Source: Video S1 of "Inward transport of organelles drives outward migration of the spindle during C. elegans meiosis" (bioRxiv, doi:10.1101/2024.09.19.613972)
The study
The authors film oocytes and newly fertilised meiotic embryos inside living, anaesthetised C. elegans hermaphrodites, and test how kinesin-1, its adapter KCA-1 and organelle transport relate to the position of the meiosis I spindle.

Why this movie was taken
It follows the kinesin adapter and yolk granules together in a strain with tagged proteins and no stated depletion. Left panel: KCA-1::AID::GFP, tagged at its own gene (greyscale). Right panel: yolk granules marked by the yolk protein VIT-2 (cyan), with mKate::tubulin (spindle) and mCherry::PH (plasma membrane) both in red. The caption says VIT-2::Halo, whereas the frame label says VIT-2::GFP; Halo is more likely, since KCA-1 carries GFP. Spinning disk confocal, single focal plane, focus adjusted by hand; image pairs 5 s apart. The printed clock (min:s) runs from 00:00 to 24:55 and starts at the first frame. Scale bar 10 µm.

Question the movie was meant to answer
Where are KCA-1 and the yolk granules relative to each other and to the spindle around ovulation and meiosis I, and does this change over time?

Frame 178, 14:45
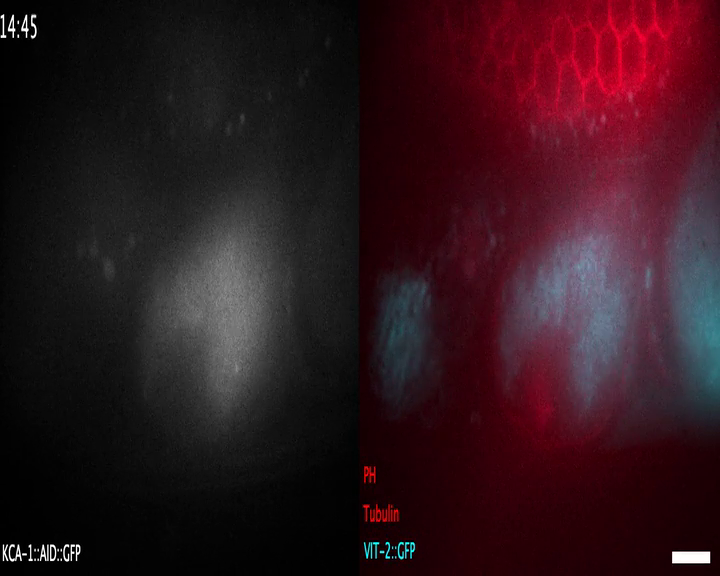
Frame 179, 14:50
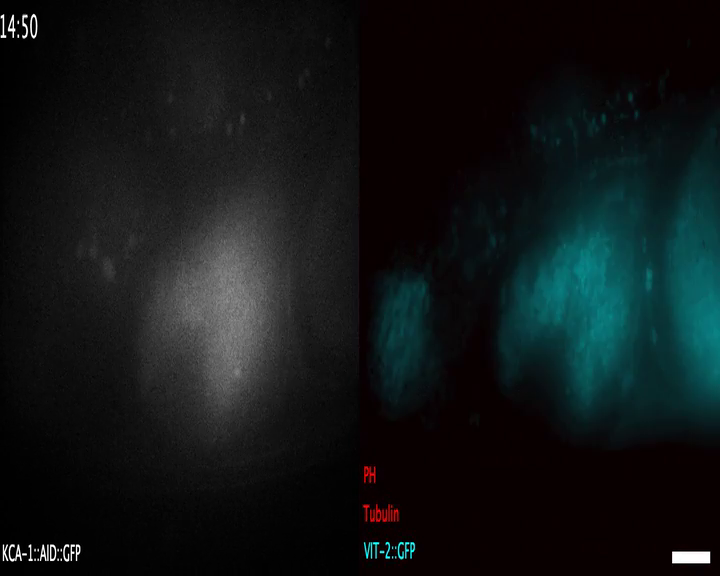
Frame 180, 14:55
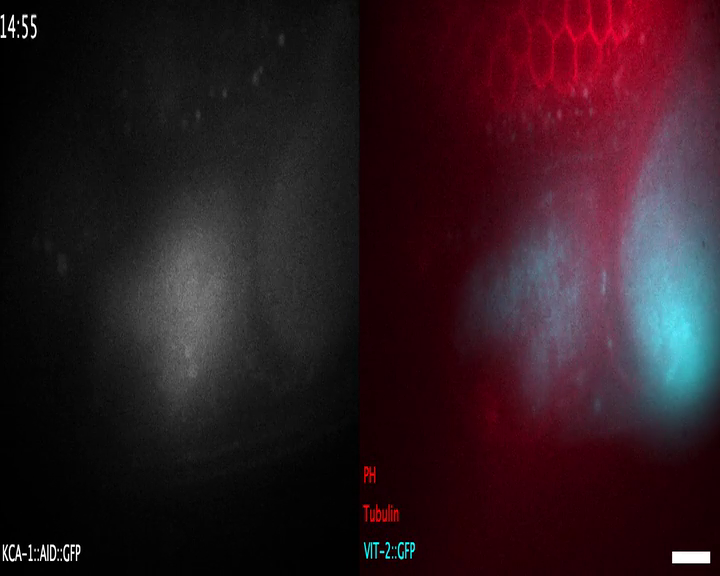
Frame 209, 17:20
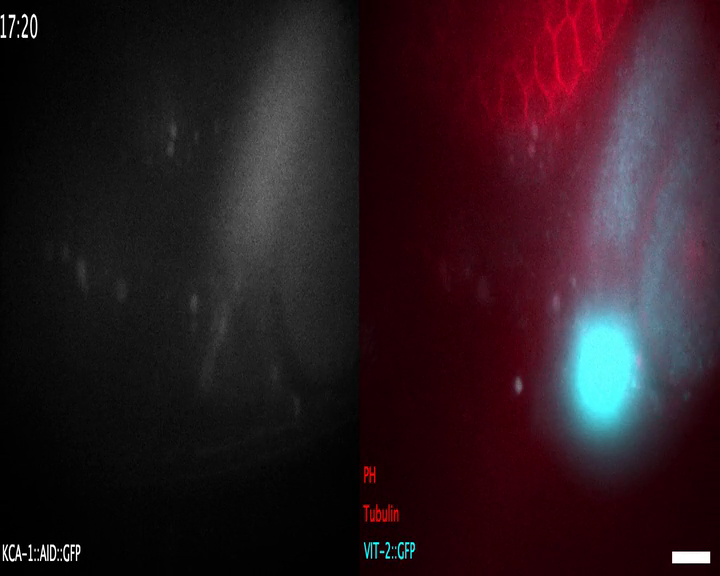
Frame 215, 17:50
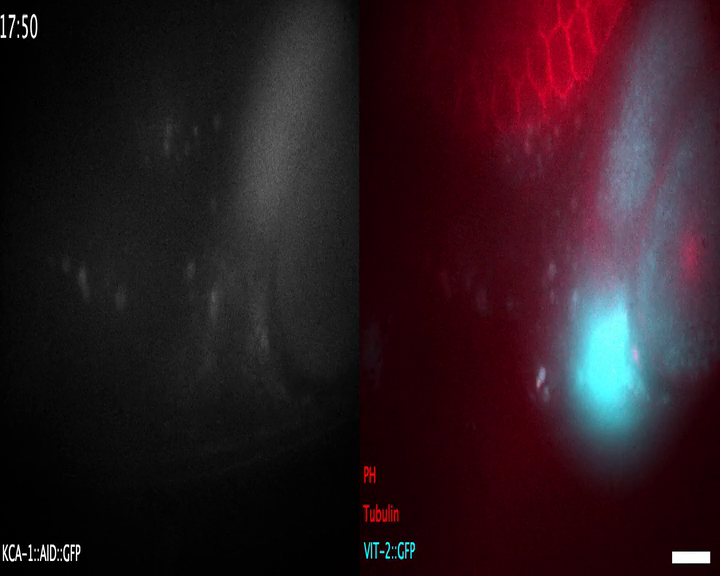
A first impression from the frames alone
KCA-1 leaves the yolk, yet the yolk stays packed. Before ovulation coarse KCA-1 patches match the yolk granules. In sharp focus from 18:00 KCA-1 is a fine, partly filamentous haze that does not follow them, while yolk keeps a compact central mass for about 7 min more. Other work reports a KCA-1 switch to filaments after ovulation, so the switch itself is not new. The less explained part is that packing outlasts detectable adapter binding. Inference: packing may be established by transport but held by crowding, a gel-like cytoplasm, or absence of outward transport. A small pool of KCA-1 still on yolk, or another kinesin-1 adapter, is also possible.

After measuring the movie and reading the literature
Yolk stays packed after its motor adapter loosens
After ovulation the motor adapter KCA-1 largely stops marking individual yolk granules while the yolk stays bunched in the cell's centre, as the authors already report; in the one KCA-1 movie the adapter's haze also stays inside the yolk-filled region instead of spreading through the cell.

Three things limit this report. It rests on one ovulated cell in the only KCA-1 movie. Nobody removes the motor after packing here, so what holds the yolk is untested. And there is no cytosolic green reference or z-stack to settle where the remaining KCA-1 sits.

Kinesin-1, through KCA-1, gathers yolk into the middle of the C. elegans oocyte as the meiotic spindle moves out. The first reader saw KCA-1 leave the yolk after ovulation while the yolk stayed packed.

At the scale of granules this is largely right. Before ovulation fine KCA-1 texture follows yolk in 67 of 68 frames (mean correlation 0.44). After ovulation the mean is 0.12, then 0.09, then 0.04, and the frames above the null fall from 24 of 32 to 11 of 33 to 4 of 19. So the match fades and is not gone at 18:00. Blur, noise and overlapped granules, imitated on early frames, leave clearly higher correlations. The weak remainder may be bleed-through: its slope is near that of the neighbouring embryo. The change itself falls in out-of-focus frames, and filaments cannot be traced.

The yolk stays packed: its area and spread hardly change while focus is fixed.

At the scale of the cell, 'leaves' is too strong. The KCA-1 haze keeps nearly the outline of the yolk (correlation 0.94-0.97 in the best planes, 0.82-0.87 in another). Both poles hold far less KCA-1 than the core even relative to red, but at the left rim the answer depends on the background chosen, and the pole/core ratio drifts upward across refocusing.

The KLC-1 movie repeats the packing. Its raw correlation halves but stays above the null, and its normalised value does not clearly fall; I therefore do not extend the loss to KLC-1 from my own measurements.

The main claim is not new. The authors state it in the Results (11/11 oocytes), the Video S1 caption and the Discussion, including maintenance after transport ceases through viscosity. Fig. 2 shows it. The central KCA-1 mass is also visible in Fig. 1I, and the model in Fig. 5H draws kinesin free but inside the core. A later preprint builds on the dissociation.

Seen: fading granule match, persistent packing, a shared central footprint, each in one cell. Inferred: passive holding. Not excluded: a retained motor-adapter pool that still contributes. Z-stacks with a cytosolic green control, and motor loss after spermathecal exit, would decide. Interest is low because the finding is the authors' own conclusion.

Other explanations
1) A KCA-1 pool on some granules or other core vesicles keeps packing active. For: shared footprint, residual correlation in 24/32 frames. Against: 4/19 frames by the end while packing persists; residual slope near the neighbour's. Probability 0.25 that it matters.
2) Dense packing hides unchanged co-localisation. For: VIT-2 contrast halves; correlation is already 0.32 during packing. Against: overlap, blur, noise and shell simulations do not reach 0.04-0.12. 0.1 as the main cause.
3) KCA-1 footprint is cell thickness or yolk bleed-through. For: left-rim result disappears with a high red background; red includes haze. Against: both poles stay low relative to red; the neighbour has as much VIT-2 (154 vs 140) but less green (68 vs 114), so at most about 62 of 114 units could be yolk-derived (a check and inference); auxin removes the green mass in Fig. 1J, though display scaling is unknown. 0.2.
4) Another adapter or kinesin-1 heavy chain still on yolk: not imaged, cannot tell.

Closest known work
Nearest: the source preprint (opened), same observation and same viscosity reading; left over are only a correlation over time with overlap controls, and a measurement of the shared footprint that Figs 1I, 2C-D and 5H already display or draw.
PMC13692239 (opened): cites the dissociation just after ovulation as a possible limit on packing.
PMC13245919 (passages opened): kinetochore linear elements stay in the cortex while vesicles stream; KCA-1 not placed on them in the passages found.
PMC12598504 (opened): another candidate kinesin-1 partner on yolk; no match for ovulation or metaphase.
PMC12475937 (abstract only). PMC2823969 (McNally 2010; not openly available).

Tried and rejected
Blur, noise or granule overlap as the whole cause of the lost correlation: not supported. Yolk bleed-through as the whole KCA-1 footprint: not supported. Complete loss of KCA-1 from yolk by 18:00: not shown (24/32 frames above null + 2 SD). KLC-1 loss by normalised correlation: not shown. A KCA-1 versus KLC-1 difference in confinement: dropped as a claim, one cell each, different planes. Slow leakage of KCA-1 from the core (pole/core 0.31 rising to 0.46): not claimed, focus and outline change; it does go against a fixed footprint. Timing the switch and tracing filaments: not possible in this file.

